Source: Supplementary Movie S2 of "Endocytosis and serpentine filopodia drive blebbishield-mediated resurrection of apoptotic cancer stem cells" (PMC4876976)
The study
The authors work with human bladder cancer cells driven into apoptosis in culture. They had earlier described "blebbishields", their name for structures that apoptotic cancer stem cells build from their own apoptotic bodies, and here they examine the cellular mechanisms involved, including membrane traffic.

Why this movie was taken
It is a drug test of the role of endocytosis. The on-screen label reads TNF-α + TL32711 + Dynasore. TNF-α with TL32711 (a Smac mimetic) induces apoptosis; dynasore inhibits dynamin and so blocks scission of endocytic vesicles. The text says RT4P (parental RT4) cells, with 100 µM dynasore in a cisplatin/lithium chloride medium, but the label matches the treatment described for the derivative line RT4v6, so the exact line and inducer are unsure. Single greyscale transmitted-light time-lapse panel, no fluorescent marker; the green text is only a label. No untreated control appears in the frames supplied. Frame interval, total duration and scale are not given.

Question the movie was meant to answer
How do the cells and any apoptotic bodies behave over time when apoptosis is induced with dynasore present?

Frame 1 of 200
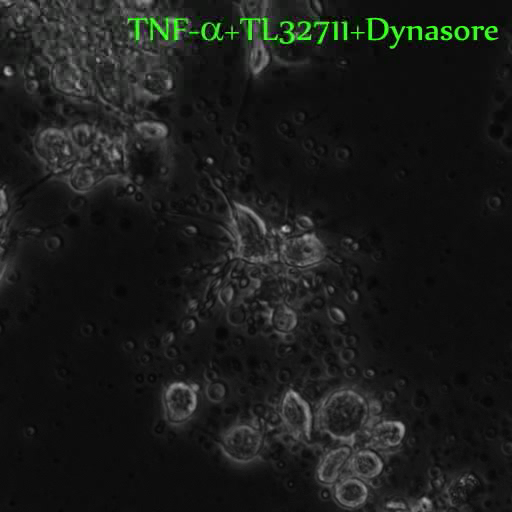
These are human bladder carcinoma cells, epithelial cells that normally spread on the dish and hold together in islands through cell–cell junctions. In other work, TNF-α bound to its receptor sends a survival signal that depends on cIAP proteins. A Smac mimetic such as TL32711 makes the cells degrade their cIAPs, so the receptor complex can activate caspase-8 and then the executioner caspases. Caspase-cleaved ROCK1 drives actomyosin contraction, and the cell blebs and breaks into membrane-bound apoptotic bodies. The authors' earlier work says that some of these cells pull their apoptotic bodies back together into blebbishields. Dynasore tests whether that recovery needs dynamin-dependent endocytosis, although it also has effects beyond dynamin.

The population already looks stressed and mixed. One crowded island persists, while other cells have rounded up singly or in a loose cluster, most still with intact outlines. Between them, a disrupted group is surrounded by many small round or teardrop-shaped bodies, probably blebs and apoptotic bodies, and thin processes, perhaps retraction fibres left as the cells shrank, still anchor it. Contrast here comes from refraction, so caspase activity and membrane integrity cannot be read, and one frame cannot separate dying cells from recovering ones.

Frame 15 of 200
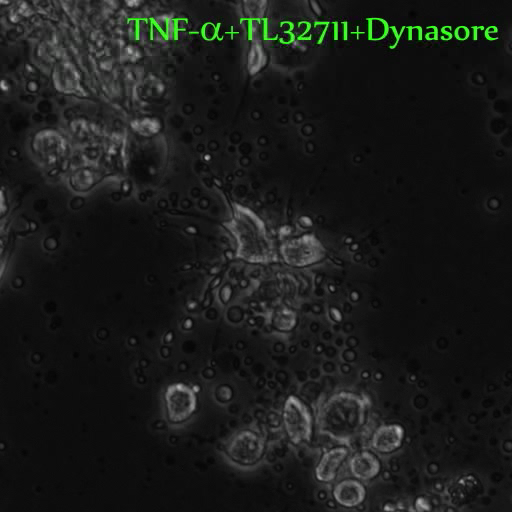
The dying cells stall rather than rebuild over this interval. In the disrupted central group, the two larger cell remnants hold their positions, and the teardrop-shaped bodies around them stay almost where they were, probably because they are still tethered to retraction fibres or the substrate. Many of the smaller round bodies between cells have shifted, as free fragments would, but I see no convergence or fusion into a larger cell-like body. That fits dynasore hindering reassembly, but the interval is short and there is no untreated control.

Beside the crowded island, a smooth, translucent, rounded compartment below a small compact cell has become better outlined. It may be a large fluid-filled bleb, with membrane lifted off the cortex by internal pressure, though its connection to that cell is unclear. In the loose cluster, the largest round cell shows a coarser interior only when the focus jumps at the very end of the interval, so this is not evidence of condensation. The same jump sharpens the small bodies, so their apparent increase is not evidence of new fragmentation.

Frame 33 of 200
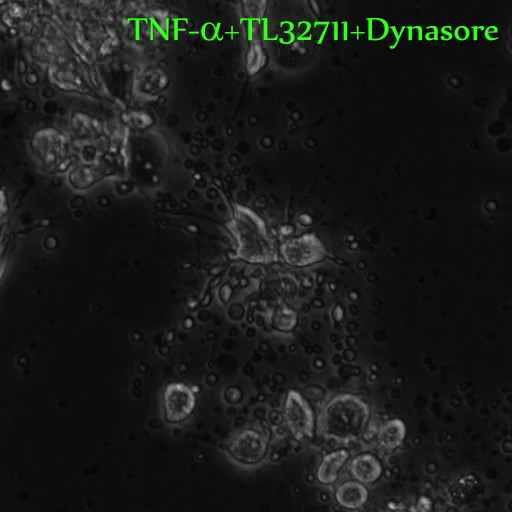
The crowded island is beginning to come apart at its edge, while the disrupted central group stays stalled. Late in the interval a dark, smooth gap opens between the stretched cells of the island and a rounded, granular neighbour. The cells may be pulling apart as caspase-driven contraction overcomes weakened junctions, but a second fluid-filled bleb would look similar.

Just below, the compact cell shrinks into a smaller, lobed form beside the large translucent compartment. This compartment neither retracts nor bursts, and small refractile particles shift position within its outline, which supports a watery interior with little cortex, though they could lie above or below it. In other cells, ordinary blebs retract once an actomyosin cortex re-forms beneath the membrane.

The central remnants and their tethered bodies barely move, and the free bodies drift without gathering into a cell. In the loose cluster, the largest cell keeps a round, intact outline, so its membrane has not visibly failed.

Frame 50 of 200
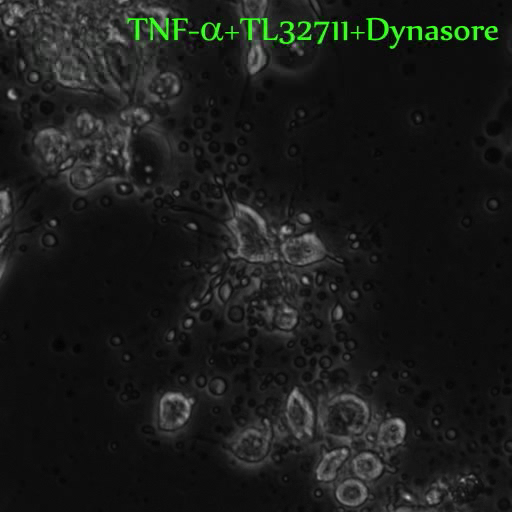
The island keeps losing cells from its edge, and the separation is clearer now. The granular neighbour stays angular and attached for most of the interval, then late on shifts away from the stretched cells and rounds up with a sharp outline. Such an abrupt release suggests that its last junctions or substrate anchors gave way under cortical tension, probably actomyosin-driven. Thin strands now cross the space it left, so the earlier gap looks more like cells being pulled apart than a second bleb.

The large translucent compartment persists at nearly the same size, and the few particles within its outline keep changing places. Its stability suggests a resealed, swollen membrane rather than an active bleb cycling through retraction.

The lone rounded cell drifts slightly and keeps its small surface bleb. The central remnants and tethered bodies still do not rebuild. This remains compatible with dynasore blocking recovery, but equally with cells already past rescue.

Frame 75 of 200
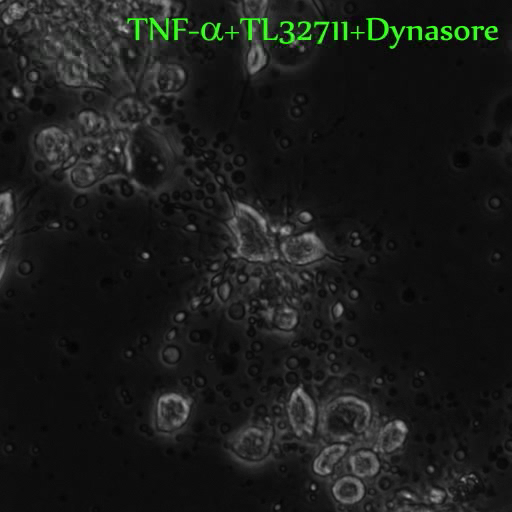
The compact cell beside the large translucent compartment reverses its earlier shrinkage. Early in the interval, it begins to widen from a small bright lobed form into a larger, duller, granular one, then keeps that shape with its outline intact. Lower refractility with greater area suggests water entry diluting the cytoplasm, perhaps as ion pumps fail on the way to secondary necrosis. Relaxing cortical tension and partial re-spreading would look similar, so this is not evidence of recovery. The neighbouring compartment stays nearly the same size, so the cell did not clearly grow by drawing it back in.

Free apoptotic bodies crowd along that compartment's outer side but keep separate outlines. Other bodies drift away elsewhere, which points to passive transport rather than attraction. The central remnants remain stalled. In the loose cluster, the largest cell keeps the same bright arc along one side and an unbroken border, so it shows no new stage of death.

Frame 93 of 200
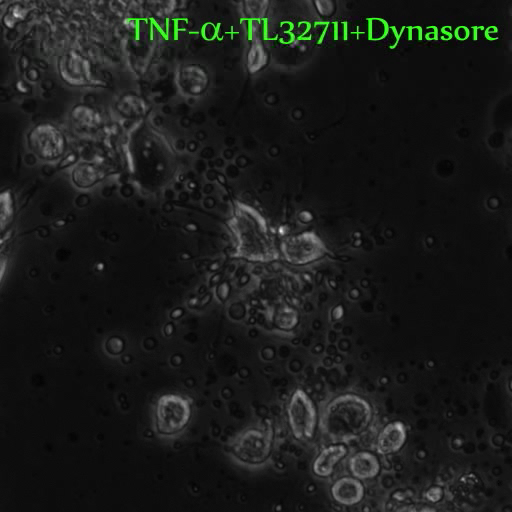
The island's edge keeps breaking up into single rounded cells. The granular cell that let go earlier now moves steadily outward and becomes nearly spherical with a crisp border, as expected once its remaining adhesions fail. Below it, two granular cells also shift outward, one rounding late, and the compact cell draws in again, so its earlier widening was probably not steady swelling toward lysis.

The large translucent compartment changes from a smooth oval to a narrower, angular shape, its upper end drawn to a point toward the compact cell. A freely floating vesicle would stay round, so this one is probably tethered to its neighbours and losing internal pressure or being pulled; my earlier view of a stable, resealed swelling is weakened.

Two well-separated free bodies beyond the central remnants drift the same way, both away from the remnants, while tethered ones stay put. That favours medium flow over attraction, although the many smaller bodies move together only locally and share no direction across the field. The central remnants still do not rebuild, and the largest cell of the loose cluster is unchanged.

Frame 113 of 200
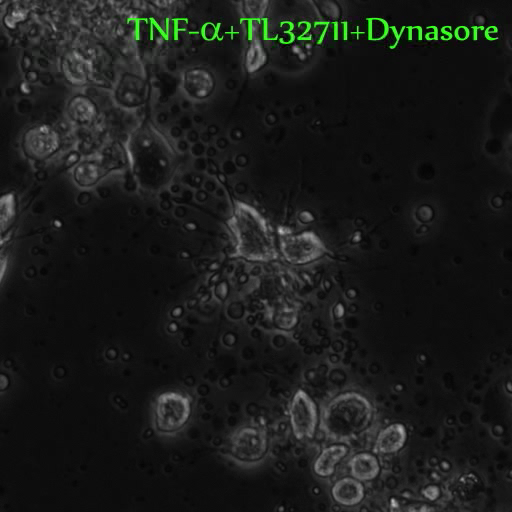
The compact cell separates from the translucent compartment and loses much of its refractility. Early in the interval it moves back toward the island and changes from a bright granular body into a dull, angular one with a thin outline, then holds that form. It may be losing dense cytoplasm through a leaky membrane, or flattening as cortical tension falls; without a permeability dye I cannot tell. As it moves off, the compartment's pointed end draws out into a narrow neck that passes beside it toward the island, strengthening the case for a tether, though simple adhesion could look similar.

The granular cell freed from the island drifts slightly farther out. Near the loose cluster, a cell keeps its process facing the cluster while its opposite pointed end blunts, so one adhesion may have weakened without the cell letting go. Two widely separated apoptotic bodies travel steadily the same way, again favouring flow.

The central remnants do not rebuild a cell, but a small bright body between them lengthens along the upper edge of one remnant, through spreading, rotation or contact with a neighbouring fragment.

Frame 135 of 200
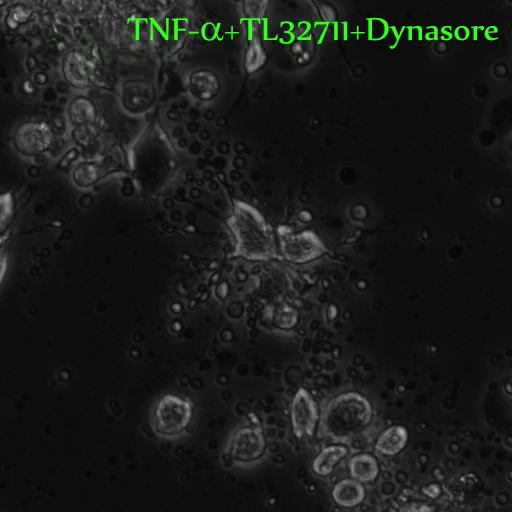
The island's edge cells keep degenerating, and the compact cell now seems to lift its membrane from its contents. It stays dull and angular at first. Late in the interval, a smooth, pale rim spreads around its lower side while the granular core stays compact, as expected if fluid pushes weakly anchored membrane off the cortex. Thin re-spreading could look similar. A rounded cell at the outer edge of the island also widens, by roughly a fifth in area, and pales as its granules gather on one side, perhaps swelling or flattening.

The translucent compartment stays drawn out toward the island and becomes more diamond-shaped, which supports tethering. Two bodies on thin fibres lengthen along them, probably under tension or by rotation. The cell near the loose cluster keeps its process, and its blunted opposite end becomes pointed again, so some adhesion or cortical activity persists.

One free body drifts steadily toward the central remnants but stays separate. A body on the far side had receded from them in the same direction, so flow explains this approach more simply than attraction. The remnants still do not rebuild.

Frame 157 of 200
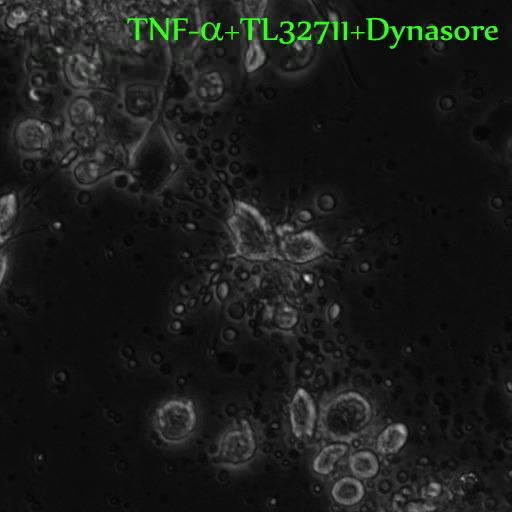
A small body beside the central remnants now looks joined to one of them, the first change there that could be fusion. Late in the interval the bright body along that remnant's upper edge becomes an arched lobe continuous with its side. Local fusion, overlap or a protrusion of the remnant itself would all look like this, and the remnant does not grow. One free body nearly reaches a small body at the same remnant's edge, yet both outlines stay separate. Below, a pale fragment gives way late to a compact, highly refractile one, through condensation or simply rotation.

At the island's edge, the translucent compartment narrows from a diamond to a teardrop with its neck drawn out farther, so a tether probably still pulls on it. Several rounded clumps now fill the granular cell freed earlier, perhaps vacuoles or condensed fragments. The compact cell keeps its pale rim without bursting.

The lone cell has become rounder, broader and less refractile, through swelling or flattening. The cell near the loose cluster shifts toward it while keeping its processes. One fibre-bound body that had lengthened is round again, which weakens my idea of sustained tension there.

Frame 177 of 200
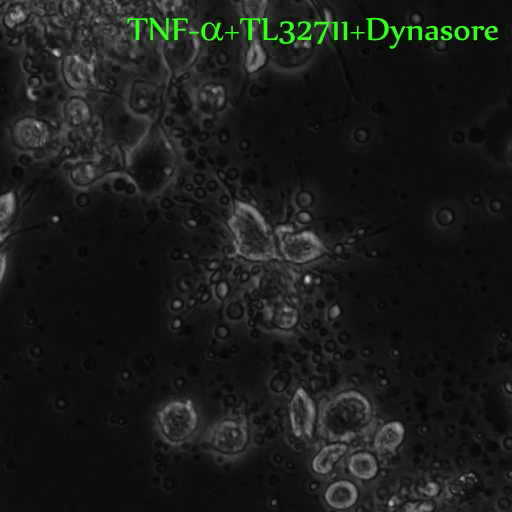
The system continues to take itself apart, and contact between bodies still does not become reassembly. The free body that was nearing the central remnants soon comes to rest against the small body at their edge, and a second, smaller body reaches the tail-like process of the same remnant and stays beside it. Another free body keeps drifting the same way over a longer distance. Flow probably delivered them, and adhesion or a physical obstacle now holds them. Their outlines stay separate, so docking without fusion fits dynasore blocking recovery, though the remnants may simply be too far gone to merge. The arched lobe on that remnant persists.

The cell near the loose cluster moves farther toward the lone cell. Its process lengthens and then shortens, but its opposite end stays pointed, so it has not lost its last adhesions. The granular cell freed from the island drifts along the island's edge with its clumps still inside an intact outline. The translucent compartment keeps its drawn-out neck, so the tether holds. The strand above leads into the tapered end of a second pale, bright-rimmed compartment, so tension may be shared between the two.

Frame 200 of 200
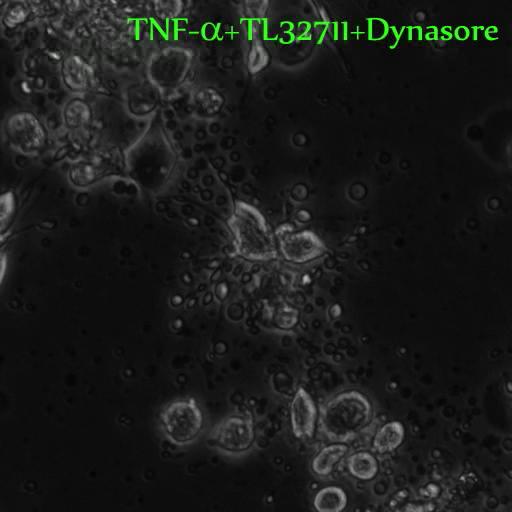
The island keeps coming apart at its edge, and by the end no dying cell has visibly rebuilt itself. Early in the interval the strand between the translucent compartment and the pale body above lets go, leaving the neck ending beside the compact cell. The pale body at once rounds up, as expected when tension is released, and then shifts down. It could be a swollen cell or a large bleb. The freed granular cell keeps its clumps, while another at the island's outer edge enlarges and turns oval, through swelling or flattening. In the loose cluster, one small round cell moves off from its neighbours by about a third of its diameter with its outline intact, so attachments loosen there too.

The fibre-bound body alternates repeatedly between round and elongated, favouring rotation over tension. A gap opens beside the free body I called docked, so any adhesion was weak. The smaller body at the tail slides to the remnant's underside and stays there, separately outlined, while another keeps drifting toward the remnants.

Apart from the lobe, the central remnants remain stalled. This fits a dynamin-dependent recovery step being blocked, but without an untreated control, irreversible death or other dynasore effects remain possible.

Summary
In other work, TNF-α with a Smac mimetic activates caspase-8, and caspase-driven contraction then breaks cells into apoptotic bodies. Here bladder cancer cells had already fragmented around a central pair of remnants by frame 1, so the movie mostly shows what follows. The crowded island lost cells from its edge: a gap opened by frame 33, a granular cell let go by frame 50, became nearly spherical by frame 93 and held rounded clumps by frame 157. A large translucent compartment changed from oval (frame 50) to angular (93) to teardrop-shaped (157), so it was probably tethered and under tension; a strand above it parted soon after frame 177. Tethered bodies barely moved. The larger free bodies I could follow drifted one way whether this took them toward the remnants or away, as medium flow would carry them. One came to rest near the remnants by about frame 169, but a gap had reopened by frame 200. The remnants kept their places and size. Most loose-cluster cells stayed intact, though one small round cell moved off from its neighbours late (frames 165–200).

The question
The movie answers it partly. With dynasore present, apoptotic bodies persisted as separate objects, and I saw no clear gathering of them into a new cell-like body (compare frames 1, 50, 93, 157 and 200). Approach without visible fusion is clearest in frames 135–200. "Stalled" needs a limit: by frames 157–200 one remnant carries a lobe where a small separate body lay before, so local fusion, overlap or membrane protrusion is possible. The movie cannot show that endocytosis was the blocked step, because it has no untreated control, no uptake marker and no viability dye. The inducer matters too: in RT4v6 cells, TNF-α with another Smac mimetic still gave blebbishields, but these did not form spheres even without dynasore (PMC4979437). Dynasore also suppresses membrane ruffling and destabilizes F-actin independently of dynamin (PMC4396812). Irreversible death remains open.

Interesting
1. The small body between the central remnants lengthens along one remnant's edge (frames 93–113) and looks like a lobe of it by frames 150–157. This could be limited fusion despite dynasore. Confidence is low, since overlap looks the same. Cells labelled with two membrane dyes and mixed, imaged in three dimensions, would show whether membranes or contents merge.

2. The large translucent compartment persists and deforms. A second pale compartment above it was joined to the same strand and rounded up when the strand let go (frames 177–183), and a similar one lies near the spindle-shaped cell beyond the island. They may be swollen blebs or cells held by membrane strands. Confidence is moderate for tethering and low for origin. Membrane and actin reporters, a permeability dye and laser cutting of the strand would test this.

3. Death is uneven: most loose-cluster cells keep intact outlines while island-edge cells deteriorate. The lone cell becomes rounder, less refractile and over a tenth larger in outline between frames 113 and 157, and a neighbour with two processes shifts toward it (frames 135–177). This could reflect differing caspase activity or membrane integrity. Confidence is high for the difference and low for its cause. A live caspase-3 reporter with propidium iodide, with and without dynasore, would distinguish surviving, apoptotic and leaky cells.

